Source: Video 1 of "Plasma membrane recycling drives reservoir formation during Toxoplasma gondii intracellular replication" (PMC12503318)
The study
The authors follow the plasma membrane of T. gondii tachyzoites, single-celled parasites that replicate inside a vacuole in a host cell (here human foreskin fibroblasts). They put a Halo tag on the major surface protein SAG1 and label it with dyes, to ask how membrane is taken up, delivered and passed on during replication.

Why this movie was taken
It is part of the basic live description of the membrane in untreated SAG1-Halo parasites. Magenta is SAG1-Halo. By the methods, parasites were labelled for 1 h before invasion with a membrane-permeable dye (Janelia Fluor 646), so surface and internal SAG1 present at that time are marked and SAG1 made later is not. Host cells are not labelled. Single panel; Leica DMI8, 100x objective, 37 °C, 5% CO2. Parasites had 1–2 h to invade before filming. The printed clock (read as h:min:s) runs from 00:00:00 to 05:10:00 over 32 frames, about 10 min per frame; the methods say 20–30 min, so the interval is unsure. Scale bar 1 µm.

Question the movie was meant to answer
Does the shape and distribution of the labelled plasma membrane change while a parasite replicates, and if so, where and when?

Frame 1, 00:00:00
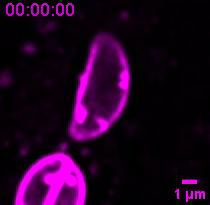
The tachyzoite at the centre appears to be a single, undivided parasite about 7 µm long, presumably newly settled in its vacuole. SAG1 is held in the outer leaflet of its plasma membrane by a GPI anchor, so labelled SAG1-Halo traces the whole cell outline. Beneath this membrane lies the unlabelled inner membrane complex, flattened sacs on a cytoskeletal scaffold. In other work, tachyzoites divide by endodyogeny: two daughters build their own inner complexes inside the mother, then emerge and take over her plasma membrane, supplemented with new material. Because the dye was given before invasion, later changes should mainly report how old SAG1 is moved, diluted or lost.

The membrane is already uneven. Three dense SAG1 patches bulge inward from the flanks, two of them near the narrower end, while the broader end is fainter. They could be membrane folds, material being internalised, or internal SAG1 close to the surface, since the permeable dye marks both pools; one frame cannot separate these. No daughter outlines are visible inside. The neighbouring, partly cropped parasite or pair has a thick labelled partition along its middle, which suggests a late stage of division or two adjoining sisters. Faint puncta outside may be shed membrane or stray dye.

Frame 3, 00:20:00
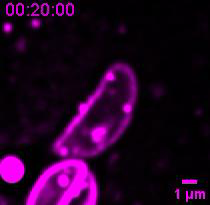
The parasite's internal SAG1 pool is mobile within minutes, and its membrane deposits are being rearranged without any sign of division. By ten minutes the broad patches on its flanks had given way to smaller puncta, several of them inside the concave side and near the broader end. Now a body approaching 1 µm sits in the cytoplasm of the narrower half, apparently clear of the membrane, with smaller puncta along the periphery. This favours mobile vesicles or endosome-like compartments over fixed folds, at least for part of the signal. In other work, tachyzoites take up surface material through the micropore, so internalised SAG1 is a plausible source. The dye also marked SAG1 already inside, however, and puncta can move through the focal plane, so uptake is not shown. One spot on the concave flank projects outward, so not all of the material lies inside.

The outline is continuous but dimmer, from either SAG1 redistribution, focus or bleaching. The neighbour keeps its partition, with a rounded labelled body beside it.

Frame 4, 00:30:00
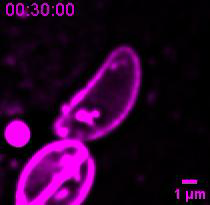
The parasite is still undivided, and its internal SAG1 is now concentrated in the narrower half. The single body there has become a lobed cluster about 1.5 µm across, while the two bright flank puncta toward the broader end are gone, leaving only a faint spot. Vesicles probably converged and docked or fused into a larger endosome-like compartment. A tubulated or reoriented organelle would look similar, and the missing puncta may simply have left the focal plane.

The narrow end is also remodelling: the labelled membrane forms a small knob behind a notch, with a dense deposit inside it and a bead at the notch. The bead could be the outward spot seen earlier, shifted toward this pole, but ten-minute sampling cannot prove it. The outline elsewhere has brightened again, so its earlier dimming was largely focus, not SAG1 loss.

The neighbour's partition has widened and branched where its rounded body lay nearby, suggesting possible merger. No daughter outlines are visible in the central parasite, so this redistribution precedes any visible budding.

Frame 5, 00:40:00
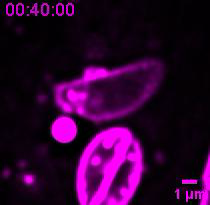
The parasite and its neighbour have turned relative to each other, and old SAG1 has gathered into a new outward patch on the concave flank, without division. The central parasite pivoted by roughly 35–40° and its narrow end swung off the neighbour, which tilted the opposite way, so drift of the whole field cannot explain this. Gliding inside the vacuole or host cytoplasm shifting the vacuoles are both possible.

The dense flank patch is about 1.7 µm long, centred a little under 3 µm from the narrow end. Ten minutes ago the same stretch was only slightly thickened, with the bead beside it, so the patch probably grew there by folding, by delivery of membrane from inside or by merging with the bead. Because it bulges outward, it is not simple uptake.

The internal SAG1 body stayed in the narrower half through the turn, now a bilobed mass just over 1 µm with two puncta by the membrane. This persistence suggests a compartment held at that end rather than chance clustering. The knob and notch are gone, so they were transient or a tilted view.

The neighbour's partition is a straight bar again, with separate rounded bodies along its flanks and inside, which weakens my suggestion of a merger.

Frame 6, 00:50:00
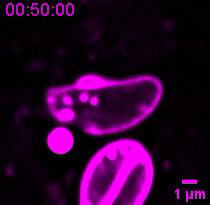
The parasite's internal SAG1 pool has dispersed again but remains in the narrower half, which still favours a regional compartment or trafficking zone. The bilobed mass is gone. Three separate puncta now lie in the cytoplasm, another sits at the narrow end's membrane, and an oval body about 1.2 µm long lies against the convex flank, where two small puncta were. This makes my fused endosome less likely: the mass was probably a loose vesicle cluster, or an organelle that can fragment. The oval body could be merged puncta or part of the old mass, moved; the sampling cannot tell.

Beside it the outline fades over a short stretch, more likely membrane curving out of focus than a break. The concave-flank patch persists and has spread to about 2 µm as a smooth lens, so it is a lasting membrane accumulation, probably folded or stacked.

The neighbour keeps its partition, but its free internal bodies are no longer distinct. The central parasite shows no daughter outlines.

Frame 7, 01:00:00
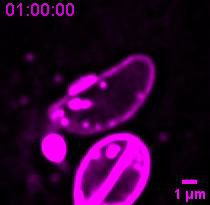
The parasite's internal SAG1 has gathered again into one elongated mass about 1.7 µm long, where three separate puncta lay ten minutes ago, still in the narrower half. Clustering and dispersal therefore look reversible, as expected of a vesicle cluster or a compartment that repeatedly fuses and fragments, although rotation through focus could contribute. The oval body on the convex flank is gone. It may have joined this mass or broken into the small puncta now lined up along that flank. A faint but continuous outline runs outside them, so the earlier gap there was indeed out-of-focus membrane.

The parasite has pivoted back by roughly 25°, reversing part of its earlier turn, while its neighbour's partition barely turned. The concave-flank patch, now a slab just over 2 µm long, turned with it, so that patch is attached to the cell. My notes omitted a dense SAG1 sphere, about 1.75 µm, beside the narrow end. It is now oval with a faint link to that end: possibly shed membrane or another parasite in cross-section.

In the neighbour, an inward membrane bulge now appears as a free body, consistent with internalisation or a focal shift. The central parasite shows no daughter outlines.

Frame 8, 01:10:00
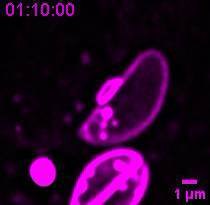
The parasite keeps reorganising its internal SAG1 in the narrower half, still without visible daughters. The elongated mass has become a lobed body just inside the lower end of the concave-flank patch, trailing a chain of puncta across the cell toward the opposite flank, where the earlier row of puncta is gone. Vesicles probably broke from the mass and converged from the periphery, though a tubular compartment seen along its length or a focal shift could look the same. The body's position makes exchange with the patch possible, but a thin dark gap separates them.

The patch now shows a dim central slit within a dense rim. This suggests folded membrane or a flattened blister rather than a solid deposit.

The parasite pivoted roughly another 15–20°. The SAG1 sphere now lies about 2.5 µm from the narrow end with no visible link, so my suggested connection was either transient or just proximity. The neighbour's free body now appears joined to its lobed, branching partition, so the merger I had doubted is again plausible.

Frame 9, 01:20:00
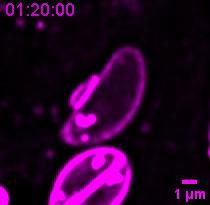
The parasite's internal SAG1 is coalescing again, still without visible daughters. The lobed body and most of its trailing chain have become one compact, bilobed mass about 1.4 µm wide in the narrower half. Its new lobe lies where the nearest side punctum was, so vesicles probably docked or fused, although a retracting tubule would look similar. One punctum near the convex flank has held its place, so not everything was gathered in.

The patch on the concave flank has opened into a sac and lengthened from about 2.2 to 2.6 µm. Its outer wall is thin and its inner wall thick, as expected if one layer of plasma membrane lifts away while the other lies against the parasite body. The study's companion movie, which adds the inner-complex marker IMC1, shows the same layout: a SAG1 sac, there called the PMR, outside the mother's IMC1 outline, present before daughter IMC1 scaffolds appear. This sac is probably the same structure, an outgrowth of the mother's plasma membrane rather than debris, though IMC1 is not marked here and the source of its membrane is not seen.

The two parasites shifted together with little pivoting, while the SAG1 sphere moved about 2 µm away, so it is physically independent. The neighbour's rounded body now joins the outer membrane rather than the partition, so any merger with the partition was not lasting.

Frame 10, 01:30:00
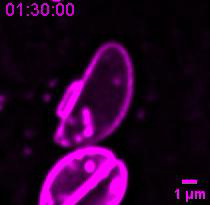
The parasite's internal SAG1 has changed from a compact mass into a rod about 2 µm long and 0.6 µm wide, still in the narrower half and with no visible daughters. The rod has shifted away from the concave flank toward the cell's middle, leaving only a faint haze below the sac. Vesicles lined up along a track or a stretching tubular endosome could produce this, as could a flattened compartment turned edge-on. The side punctum stays near the membrane, while the narrow end now carries two denser beads and a faint punctum appears in the broader half, so labelled material is not strictly confined.

The sac's slit has narrowed at nearly unchanged length, suggesting that it flexes or tilts rather than steadily inflating.

The neighbour's partition now meets a notch in its outer membrane, favouring two abutting sisters with a cleft between them over one undivided cell. Its rounded body is free again, so its contact with the outer membrane was either brief or only apparent.

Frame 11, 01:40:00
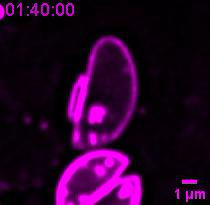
The neighbour now reads more clearly as two sister parasites pulling apart at one end. The notch where their partition meets the surface has become an open cleft, with one sister's pointed tip projecting about 1 µm beyond the junction. The partition is therefore probably both sisters' membranes pressed together, still apposed deeper in. A change in tilt could exaggerate the opening. One sister now shows two rounded SAG1 bodies where one was distinct, by splitting, internalisation or a focal shift.

In the central parasite, the SAG1 rod has given way to a compact, lobed mass about 1.2 µm across, farther from the narrow end, with a short separate rod near that end's membrane. The rod may have rounded up or fragmented, or the side punctum may have become the short rod. Either way, material stays mostly in the narrower half, and no daughters are visible.

The flank sac is now about 3 µm long, against 1.7 µm when first distinct an hour ago, so membrane has probably been added or unfolded there step by step. Its slit has reopened as the parasite pivoted roughly 10°, so the lumen itself flexes or tilts rather than steadily inflating.

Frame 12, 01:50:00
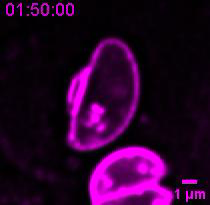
The parasite's internal SAG1 is loosening again, still in the narrower half and with no visible daughters. The compact mass is now an irregular, branched cluster about 1.5 µm long with a separate punctum beside it, and the short rod near the narrow end is gone. The rod may have moved inward to become that punctum, but loss from focus is equally possible. The narrow end's outline, faint before, is again continuous, so membrane was not missing there.

The sister pair turned by roughly 20–25° and moved more than 2 µm, while the central parasite barely pivoted, opening a gap between them. They are therefore not rigidly connected and may occupy separate vacuoles. The sisters' cleft persists but is shallower, with a blunter tip, so my reading of them pulling apart probably owed something to tilt. Only one free body remains near the cleft.

The sac's slit has shortened to about 1 µm, which again argues against steady inflation.

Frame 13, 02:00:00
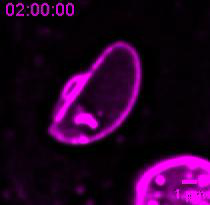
The parasite's internal SAG1 has gathered once more, with the branched cluster and its separate punctum giving way to a smooth, curved body about 1.6 µm long in the narrower half. The punctum may have joined one end, and only a faint haze and one small punctum remain nearby. Vesicles probably docked or fused, though a tubular compartment turning into the focal plane would look similar. A dense SAG1 patch has also appeared on the membrane near the narrow end, where there was only haze. It could be a vesicle docking, material being internalised or a fold.

The parasite pivoted about 20° while the sister pair moved away, widening the gap from under 1 µm to roughly 3 µm. This strengthens the case for separate vacuoles. The pair's partition and cleft are no longer in view; several rounded bodies appear inside, possibly exposed by the shift.

The sac's slit stays near 1 µm as the sac turns with the cell, and no daughters are visible.

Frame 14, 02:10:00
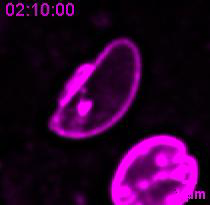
The parasite has compacted its internal SAG1 again while its flank sac has kept extending. The sac now runs about 3.3 µm along the concave flank, roughly twice its length when first distinct, so this surface has gained or unfolded membrane well before any visible division. Its slit has nearly closed while its bulge persists, so the lumen probably flattened or tilted rather than the sac detaching. The cell section, sac included, has also widened from about 3.6 to 4.4 µm since the start, by growth or by rolling about its long axis.

The curved internal body about 1.6 µm long is now a wedge about 1 µm across. It has shifted slightly away from the narrow end, with faint haze below it and a dim punctum between it and the flank sac. The parasite barely pivoted, so whole-cell rotation is a poor explanation, though the compartment itself could have turned or left focus in part. The dense membrane patch near the narrow end is gone, so it was transient or out of plane, and internalisation there remains unproven.

The sister pair moved back, narrowing the gap to roughly 2 µm. Its partition and notch are visible again, so their absence last time reflected framing or focus. The partition broadens toward the notch around small dark gaps, consistent with two membranes incompletely pressed together. The central parasite shows no daughters.

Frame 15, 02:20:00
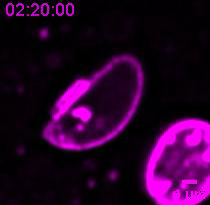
The parasite is loading or regrouping old SAG1 in the narrower half again, still without visible daughters. The compact wedge has become a two-lobed body about 1.4 µm long, with one lobe reaching toward the flank sac. The dim punctum that lay between them is gone, so it may have docked with the body, although loss from focus would look the same. A separate punctum now sits just below, and fainter ones gather near the narrow end, so gathering and dispersal probably run together.

The flank sac keeps its attachment and length, now a straighter slab with a hairline slit, which fits a flattened sac that persists while its lumen varies.

In the sister pair, which has shifted about 2.5 µm, the rounded SAG1 body has enlarged and extends a lobe toward the outer membrane, near a blunt inward bulge. Either docking or internalisation would fit; a tilt is also possible, because the partition is now poorly resolved. More puncta appear outside the cells, possibly shed membrane, but their origin is unknown.

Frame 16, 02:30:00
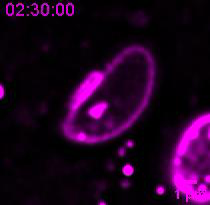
The parasite has condensed its internal SAG1 again in the narrower half, with no visible daughters. The two-lobed body is now a single teardrop, still about 1.4 µm long. The lobe that reached toward the flank sac and the punctum below are no longer distinct. They were probably drawn in, although a compartment turning in place would look similar. The teardrop's tip now points away from the sac, so any approach to it did not lead to lasting contact.

A dense spot has appeared on the membrane near the narrow end, perhaps the faint puncta gathering there earlier. Similar patches have been transient, so docking and uptake remain equally possible. The sac persists with its slit almost closed.

Outside, a round SAG1 body about 0.8 µm across is sharp where a fainter punctum lay, after allowing for the parasite's shift of about 1 µm. It therefore probably came into focus rather than being newly shed. The sister pair moved farther the same way, slightly widening the gap; more of it is now cropped, so the fate of its lobed body is unclear.

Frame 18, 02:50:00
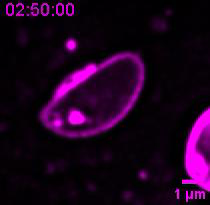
The parasite's internal SAG1 went through another reshaping cycle in the narrower half, with no visible daughters. The teardrop first bent into a hook with a faint tail, then rounded up into a mass about 1.2 µm across, lying about 0.5 µm farther from the flank sac. A tubular compartment retracting, or turning end-on, would fit this better than simple gathering of puncta.

Near the narrow end, the dense membrane spot became a punctum against the membrane's inner face and now sits just inside it. Inward movement tips the balance toward uptake for this spot, although a docked vesicle letting go would look the same.

The sac has thinned along the flank, with a small unlabelled gap midway, but stays attached as the parasite pivots roughly 15°. It is flattening or tilting, not being shed.

The SAG1 bodies between the parasites are gone and a different one lies off the concave flank, so this outside material is mobile or drifting through focus.

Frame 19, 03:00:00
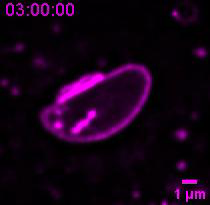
The parasite has drawn its internal SAG1 out again, with no visible daughters. The compact mass is now a beaded rod about 2 µm long and 0.45 µm wide, running toward the middle of the cell, where the mass had a faint tail. The rod at 01:30 was about as long, so probably one tubular compartment extends and retracts, or turns edge-on. The beading also allows a chain of docked vesicles.

The punctum near the narrow end has stayed just inside the membrane without joining the rod. Its persistence fits an internal vesicle, but does not show where it came from.

The flank sac has thickened again, and its midway gap is replaced by a hairline slit near the outer wall. The thinning I called flattening was therefore reversible or due to tilt, and little membrane was lost.

The sister pair has left the view, moving at least 1.5 µm while the central parasite pivoted under 10°, further evidence for separate vacuoles. Round SAG1 bodies lie where the pair was, but nothing shows that it shed them.

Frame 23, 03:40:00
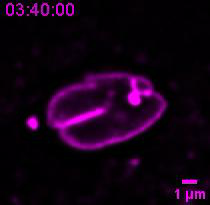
The central parasite is now dividing: its surface membrane folds in between two emerging daughters while its flank sac gives way. The narrow end was unsplit at 03:20 and carried a dense notch at 03:30. It is now two lobes separated by a partition about 3.5 µm long, so furrowing is fast once begun, though rotation could have exposed an existing cleft. This pole is probably apical: micropores lie mostly in the apical half in other work (PMC10105704), and internal SAG1 long gathered at this end. SAG1-positive material is added between daughters as the membrane invaginates (PMC11377541), so the partition's strong signal may come from surface flow, recycled internal material or both.

The double-walled sac was still about 3 µm long at 03:20, then became a shorter slab with a bead at its broader end. Now a single thin wall, starting at a step, spans roughly 3 µm there, as if the sac had opened into the body outline. In the companion movie a similar sac shrinks as daughter IMC1 scaffolds grow, so its membrane probably goes to the daughters; tilt could still hide an inner wall here.

The rod dispersed by 03:10, then a large SAG1 body appeared in the formerly broader half; it now joins the flank by a stalk, so my narrower-half confinement no longer holds. It may be gathering at the future residual body, or receiving sac membrane. Because the inner complexes are unlabelled, my "no visible daughters" never excluded earlier budding.

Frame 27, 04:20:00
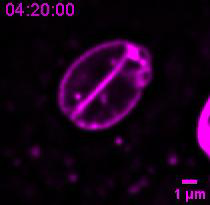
The mother has nearly finished dividing into two sister tachyzoites, leaving a probable residual body at the pole opposite the first furrow. The partition lengthened from roughly 3.5 µm to just over 5 µm within ten minutes, reaching the dense SAG1 body, then changed little. Residual bodies are basal in other work (PMC10105704), so this supports my reading that furrowing began apically. The dense body has stayed at that pole, strengthening its link to the residual body, and is now a patch where the daughters' membranes meet.

Leftover mother membrane first enclosed a rounded compartment about 2 µm across there, with a smaller loop outside at 04:00. By 04:20 the compartment has become a thin cap of ruffled membrane and small loops. The daughters probably absorbed its contents and perhaps its membrane, though tilt could flatten it too.

Both daughters keep SAG1-labelled outlines, so both inherit old membrane. Faint puncta inside them could be surface uptake, delivery from the residual body or mother's vesicles passed on.

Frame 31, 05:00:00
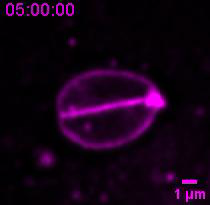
The two daughters are consolidating their shared basal pole, where leftover maternal membrane has condensed into one dense SAG1 deposit. The loops and ruffles were no longer distinct by 04:30, and the lobed mass then compacted into a wedge about 1.3 µm across that slightly protrudes from the pole. This strengthens the residual-body reading. It also weakens my suggestion that the daughters absorbed the cap: its membrane may instead have collapsed into this deposit, although tilt could hide remaining loops.

The partition stays straight, at about 5.5 µm, and brighter than the outer membrane, as expected of two closely apposed membranes, so furrowing seems finished while the sisters remain together. They pivoted nearly 40° as a unit, mostly after 04:40, with the deposit staying at their junction. In other work, residual bodies keep sisters connected.

Each daughter retains sparse SAG1 puncta in its apical half, possibly in endosome-like compartments, but whether these are inherited or newly internalised is unresolved.

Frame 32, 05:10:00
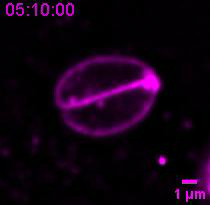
The two daughters remain joined at their basal pole, while their apical ends now look more distinct. The partition curves into one sister's rounded tip, which reaches about 0.5 µm beyond the other's and leaves a shallow step between them. The sisters may be sliding or rounding up as their membranes part there, although a slight tilt during their roughly 7° joint pivot could also expose the step.

The basal SAG1 deposit persists but is rounder and protrudes less, consistent with maternal membrane still settling at a residual body; nothing shows it being absorbed.

One daughter keeps its punctum beside the partition near the apical end. In the other, the free punctum is gone and a small SAG1 bulge touches the partition more basally. That vesicle may have docked, or this may be a separate uptake site or a focal shift.

Both daughters end the movie with labelled outlines, so old surface membrane was inherited by both while much of it accumulated at their shared basal pole.

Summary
The tachyzoite keeps old SAG1 on its surface and in a mobile internal pool, builds a membrane sac on one flank, and passes on labelled membrane as it divides into two. Through 03:20 it stayed visibly undivided. Until 03:00 internal SAG1, mostly in the narrower, probably apical half, repeatedly gathered into masses or rods and dispersed. The flank sac began as a 1.7 µm patch at 00:40, opened a lumen by 01:10–01:20, doubled to about 3.3 µm by 02:10, then held near 3 µm until 03:20. The internal rod dispersed by 03:10, and a large SAG1 body later appeared in the broader half. The narrow end was notched at 03:30. By 03:40 a partition about 3.5 µm long separated two lobes, and the sac had become a single-walled bulge in the outline. The partition exceeded 5 µm ten minutes later, reaching the opposite pole. Leftover membrane there formed a compartment, then ruffles by 04:20, and condensed into a dense deposit by 05:00, probably at a residual body. At 05:10 two outlined sisters remained joined there. Daughter inner complexes were unlabelled, so when budding began is unknown, and rates depend on the uncertain frame interval.

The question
Yes: labelled membrane changes shape and distribution during replication, in three places. First, plasma membrane collects as a sac on the concave flank of the undivided mother (00:40–02:10; compare 00:20, 01:20 and 02:10). Second, the sac is lost as the surface folds inward from the narrow pole (03:20–03:40), crossing the cell by about 03:50. Third, membrane collects at the basal pole (04:00–05:10). Comparing 02:50 with 05:10 shows the outcome: a sac-bearing outline becomes two outlines with a shared partition and basal deposit. The companion movie shows a like sac, called the PMR, lying outside the mother's IMC1 outline before daughter IMC1 appears and shrinking as the daughters grow, so the sac is probably a regular step. Single-plane imaging of one division cannot separate uptake, recycling and delivery, or exclude rotation. Dense structures are saturated, the outline fades by about half from bleaching, dilution or loss, and unlabelled new SAG1 hides added membrane.

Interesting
1. Internal SAG1 cycles between clusters, rods and puncta in the probable apical half. This could be an endosome-like compartment fusing, fragmenting or tubulating; fixed micropores, mostly in the apical half, take up SAG1 in other work (PMC10105704). Recurrence is well supported, but identity is uncertain. Fast z-stacks with endosomal markers, impermeant-dye labelling and micropore (K13) depletion would test its identity and source.

2. The flank sac doubled in length while attached, then merged into the outline as furrowing began. It may be a store of plasma membrane made before the daughters need it. Growth, attachment and timing are well supported, and the companion movie repeats the pattern; transfer to the daughters is inferred. Correlative electron microscopy would show its structure, and photoconverting sac SAG1 would show whether it reaches the partition.

3. The internal rod vanished shortly before a SAG1 body appeared in the broader half, and that body was joined to the flank, near the sac's old broader end, as the sac disappeared. Old material may be relocated for recycling or disposal at division. The order is visible, but a link is a guess from one cell. Photoconverting the rod or the sac alongside an inner-complex marker, in many divisions, would test it.

